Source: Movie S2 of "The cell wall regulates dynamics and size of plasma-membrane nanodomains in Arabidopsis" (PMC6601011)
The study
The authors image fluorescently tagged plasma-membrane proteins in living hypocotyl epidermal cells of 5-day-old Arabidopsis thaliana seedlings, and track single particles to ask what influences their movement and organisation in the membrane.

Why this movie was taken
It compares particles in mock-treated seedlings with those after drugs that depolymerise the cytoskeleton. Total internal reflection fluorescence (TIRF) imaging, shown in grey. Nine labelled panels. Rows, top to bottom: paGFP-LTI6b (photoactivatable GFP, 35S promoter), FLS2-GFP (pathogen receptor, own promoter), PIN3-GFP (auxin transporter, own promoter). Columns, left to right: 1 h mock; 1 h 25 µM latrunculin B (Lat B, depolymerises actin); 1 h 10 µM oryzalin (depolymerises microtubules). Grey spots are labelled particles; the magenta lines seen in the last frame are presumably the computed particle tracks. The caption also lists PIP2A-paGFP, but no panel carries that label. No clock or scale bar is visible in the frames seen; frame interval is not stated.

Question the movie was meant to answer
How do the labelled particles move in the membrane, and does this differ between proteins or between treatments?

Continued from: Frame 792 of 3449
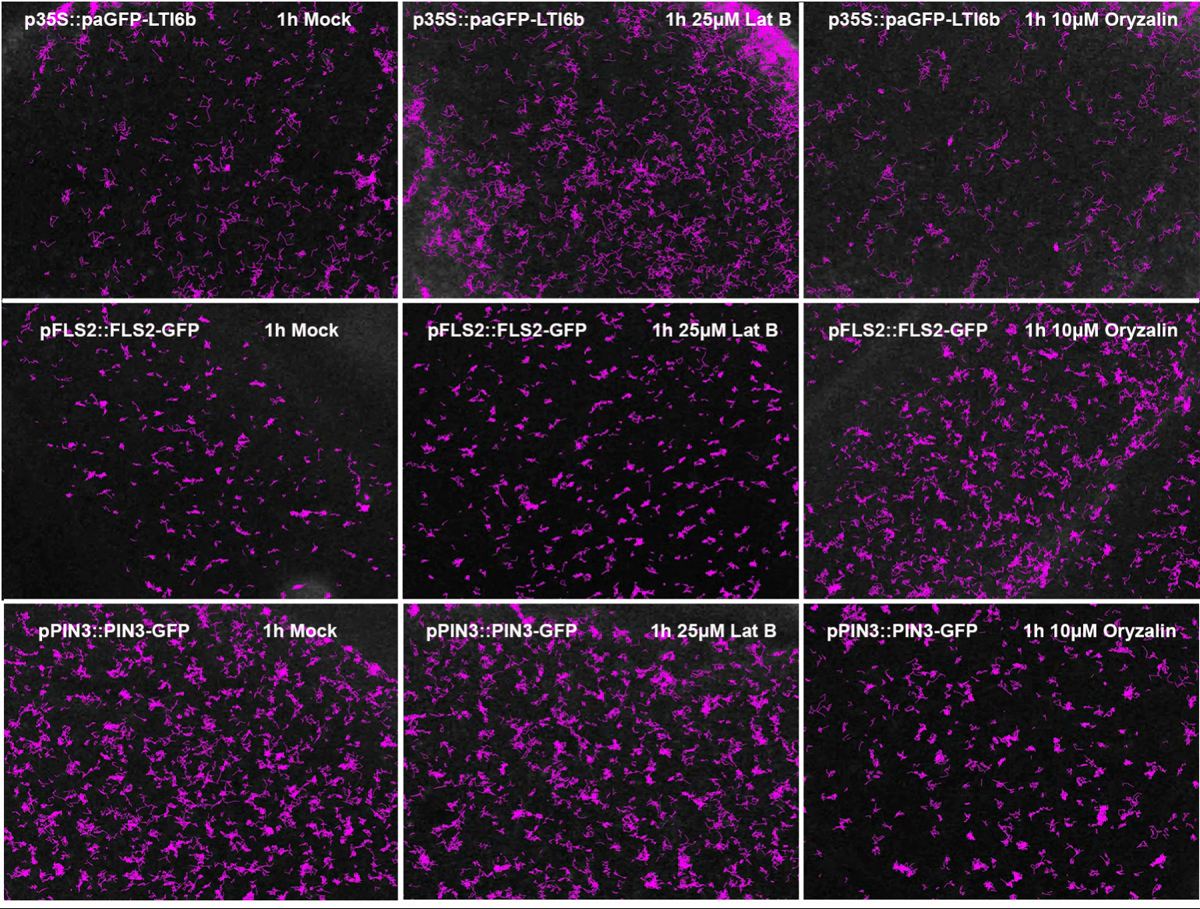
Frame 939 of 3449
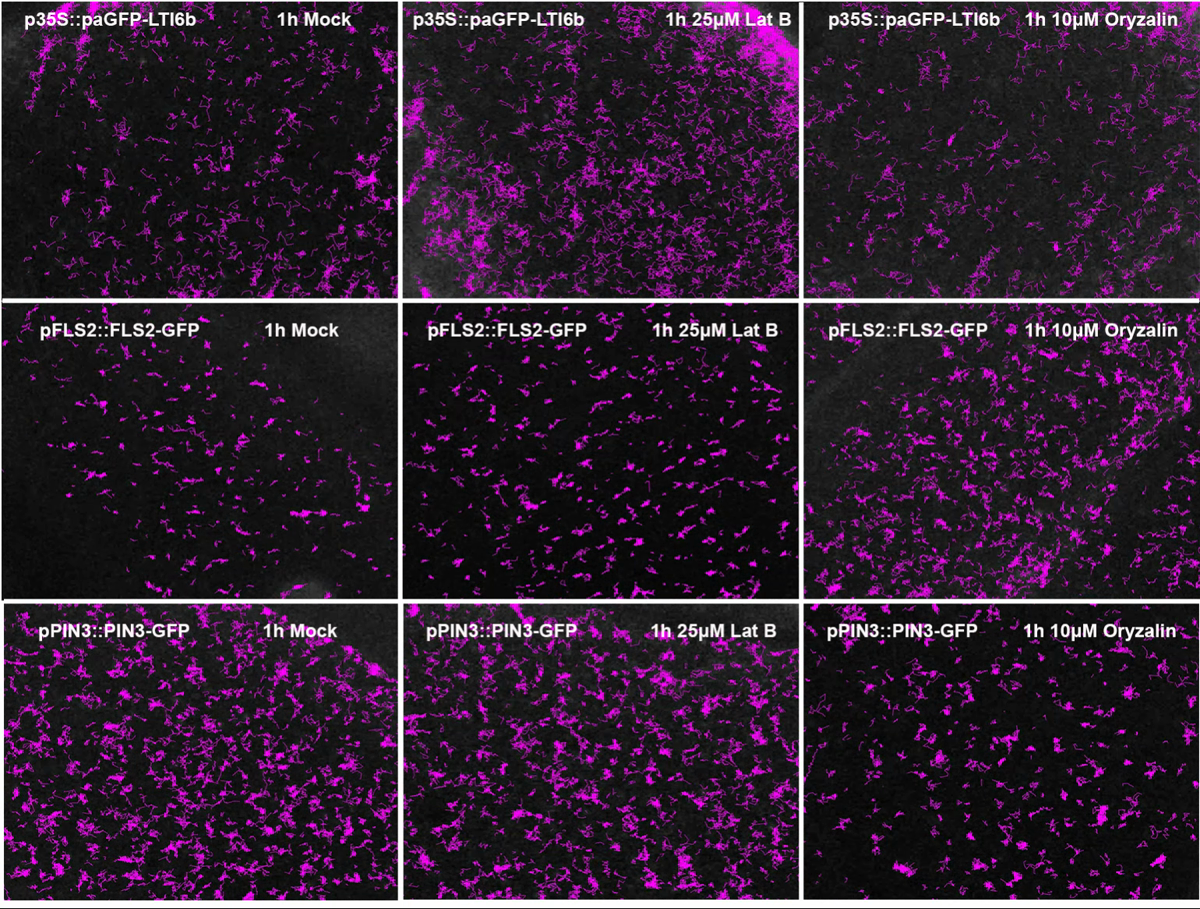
LTI6b continues to turn over as a visible pool in all three cells, and its new tracks are gathering mainly at the cell flanks. In mock, they build up in a narrow band along one flank. Under oryzalin, tracked area grows by almost half, most densely toward the cell's lower flank. Under Lat B, both flanks with diffuse paGFP glow thicken, while the middle of the membrane gains somewhat fewer short paths.

This clustering probably reflects geometry rather than docking: the membrane curves away from the coverslip there, so more of it may be projected into a strip, and molecules become resolvable as the glow bleaches. The mock band therefore should not be read as LTI6b running along a filament, and the oryzalin gain should not be read as a response to microtubule loss, because mock rises alongside it.

FLS2 in mock and Lat B keeps essentially the same track outlines. FLS2 under oryzalin and PIN3 in all three treatments add only slightly. That remains uninformative about tethering or drug effects, because their GFP is probably mostly spent.

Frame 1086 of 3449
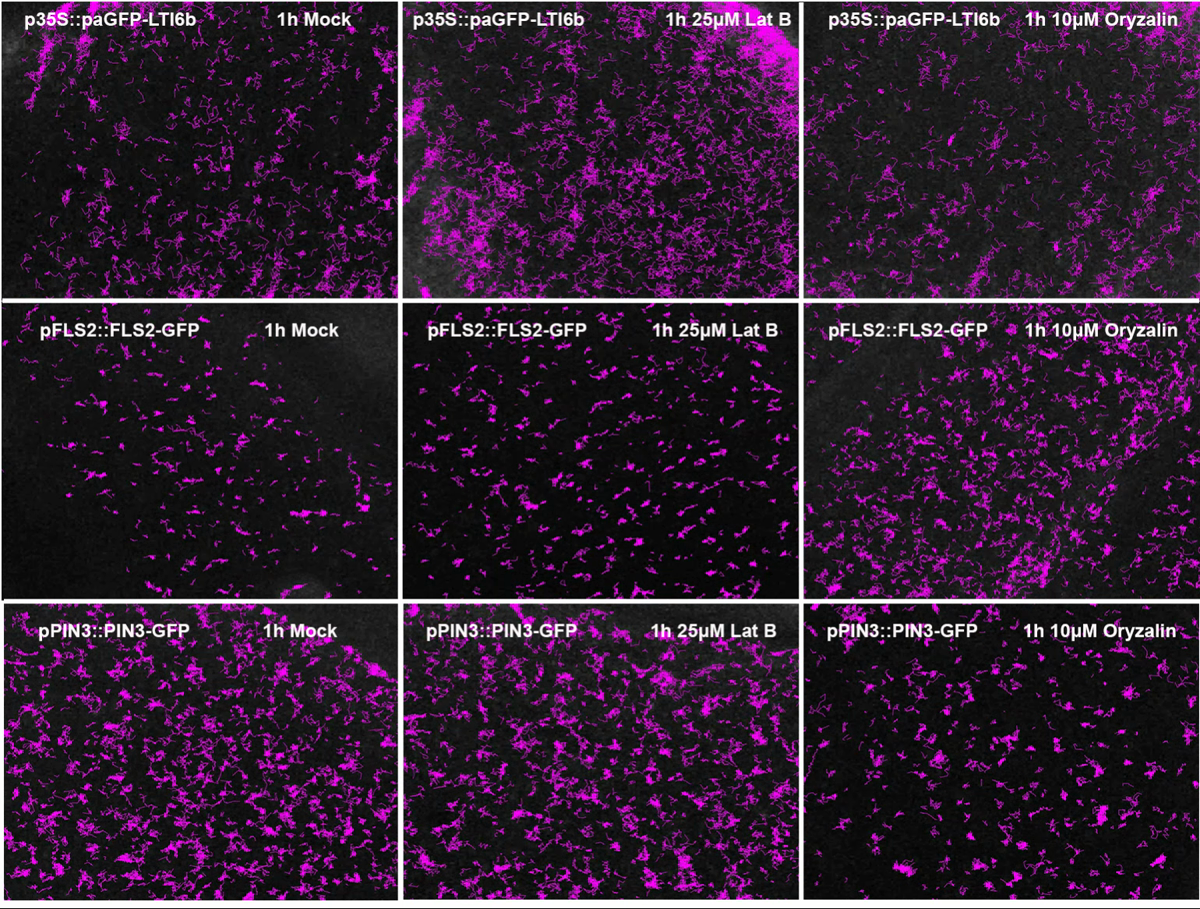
LTI6b molecules are still appearing one after another, with no slowing in any cell. Tracked area grows by about a third under oryzalin, a quarter in mock and a sixth under Lat B, so the three cells are now sampled at similar rates. In mock, short winding paths fill the half of the membrane away from the early tracks as fast as they thicken the flank band. Under oryzalin, the flanks still gain most, and under Lat B new paths fall on the glowing flank and in gaps across the middle. The paths stay short and winding, as expected for lateral diffusion rather than filament-guided transport. A sustained supply probably means paGFP is still being activated, perhaps topped up by molecules diffusing in from unbleached membrane; the tracks cannot separate these sources.

FLS2 in mock and Lat B keeps the same outlines. FLS2 under oryzalin gains about a tenth, with tracks across the membrane and along one flank, and PIN3 adds a few percent. With their GFP probably nearly spent, this says nothing new about whether actin or microtubules restrain them.

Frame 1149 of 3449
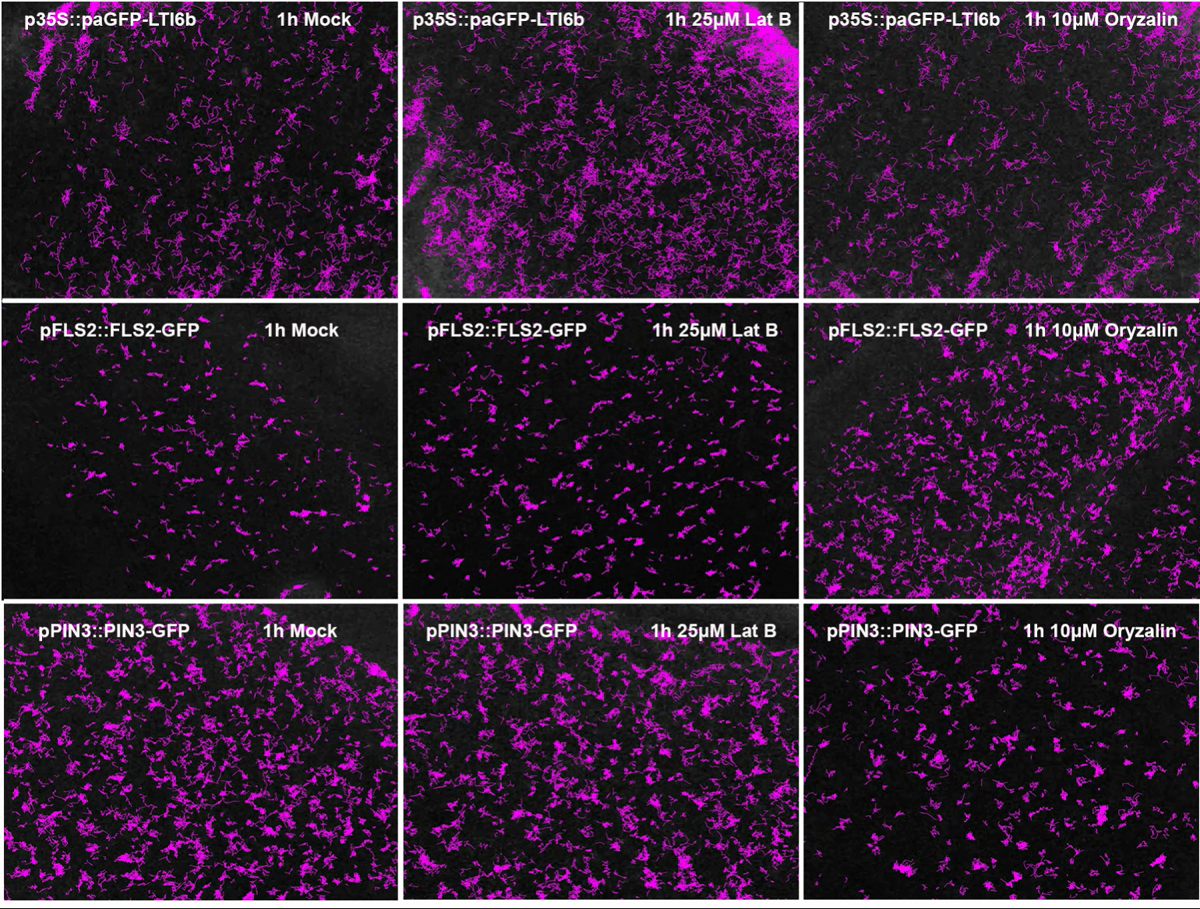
LTI6b is still turning over as the recording ends. In this short last interval it adds tracks in all three cells at much the same rate as before, while FLS2 and PIN3 in every treatment hardly change. The contrast fits GFP that was fluorescent from the start and has bleached, against paGFP with a reserve still being activated. It does not show that FLS2 or PIN3 have slowed or become anchored.

The accumulated LTI6b paths are mostly thin, open and winding, whereas FLS2 in mock and Lat B left compact knots. PIN3 lies between them, because its crowded tracks overlap. The difference between LTI6b and FLS2 is still easier to see than any effect of the drugs.

The suggestion that LTI6b lacks strong docking sites needs a limit, because a few dense LTI6b knots stand out, including an isolated one in the middle of the oryzalin-treated membrane. That knot could be a locally trapped molecule, a small aggregate or a stationary autofluorescent spot, and one example cannot be credited to microtubule loss.

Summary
In hypocotyl epidermal cells, plasma-membrane proteins diffuse sideways in a bilayer pressed between the cell wall and the cortical cytoskeleton. All cells had been treated for an hour before frame 1, when FLS2 and PIN3 already sat in puncta under every treatment. No clock is shown, so times are frame numbers; the file is blank after about frame 1150.

By frames 36 to 99, FLS2 and PIN3 were mostly retracing small patches, while LTI6b left thinner, more open, briefer paths. FLS2 tracks under Lat B matched mock in size; under oryzalin they were longer and became ragged by frame 204, in a field that slid steadily. As fluorescence faded, probably through bleaching, FLS2 in mock and Lat B nearly stopped adding tracks by about frame 500, PIN3 slowed gradually, and FLS2 under oryzalin stalled and then resumed at about frame 420. LTI6b kept yielding new paths to the end, most abundantly under Lat B; in mock and oryzalin its supply dwindled, then rose together from about frame 600, probably because more paGFP was activated. The cumulative tracks record where molecules were detected; they do not show protein building up.

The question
The movie answers this partly. FLS2 mostly jiggles within small patches. Tracks first seen before about frame 200 and compared at the same age (12 frames) span about 15% more for LTI6b than for FLS2 in mock and Lat B, a modest difference; PIN3 lies between and is not clearly separable from LTI6b. Other work found LTI6b far more mobile than FLS2 (PMC3865442). Neither drug abolishes confinement, so intact actin or microtubules are not its sole cause; a wall constraint or membrane clustering is plausible but untested here. Lat B shows no visible effect on FLS2 track size. Under oryzalin FLS2 tracks span about 15% more than mock after 12 frames and 25% more after 60, but sliding of the field, brightness and linking errors could explain much of this. Late frames add little for FLS2 and PIN3. Drift-corrected diffusion coefficients and replicate cells are needed.

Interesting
1. Elongated FLS2 tracks lean along one axis in mock and Lat B alike, without appreciable drift by frame 204, and much less under oryzalin. Confinement could be anisotropic, perhaps along aligned wall polymers or microtubules. Confidence is low: PIN3 and LTI6b show a weaker lean along a similar axis, so imaging may contribute, and the oryzalin field slides. Rotating the sample on the stage, with a cellulose stain or microtubule marker, would test it.

2. FLS2 in mock gains two short rows of tracks near one flank, the first spreading from about frame 250 and the second from about 400, both nearly complete by 645. A motile FLS2-bearing endosome beneath the membrane could leave such a row, as could receptors unmasked at the edge or a drifting autofluorescent body. Confidence is low. Imaging with an endosome marker, and asking whether rows disappear under Lat B, would help.

3. LTI6b leaves rare dense knots, including an isolated one under oryzalin that is detected from about frame 25 and thickens in place until about 500, far longer than most LTI6b paths last. Local trapping or aggregation could hold molecules there, or the spot may be autofluorescent. I am confident of repeated detection, unsure of cause. Unactivated and untransformed controls, plus step-bleaching, would distinguish these.

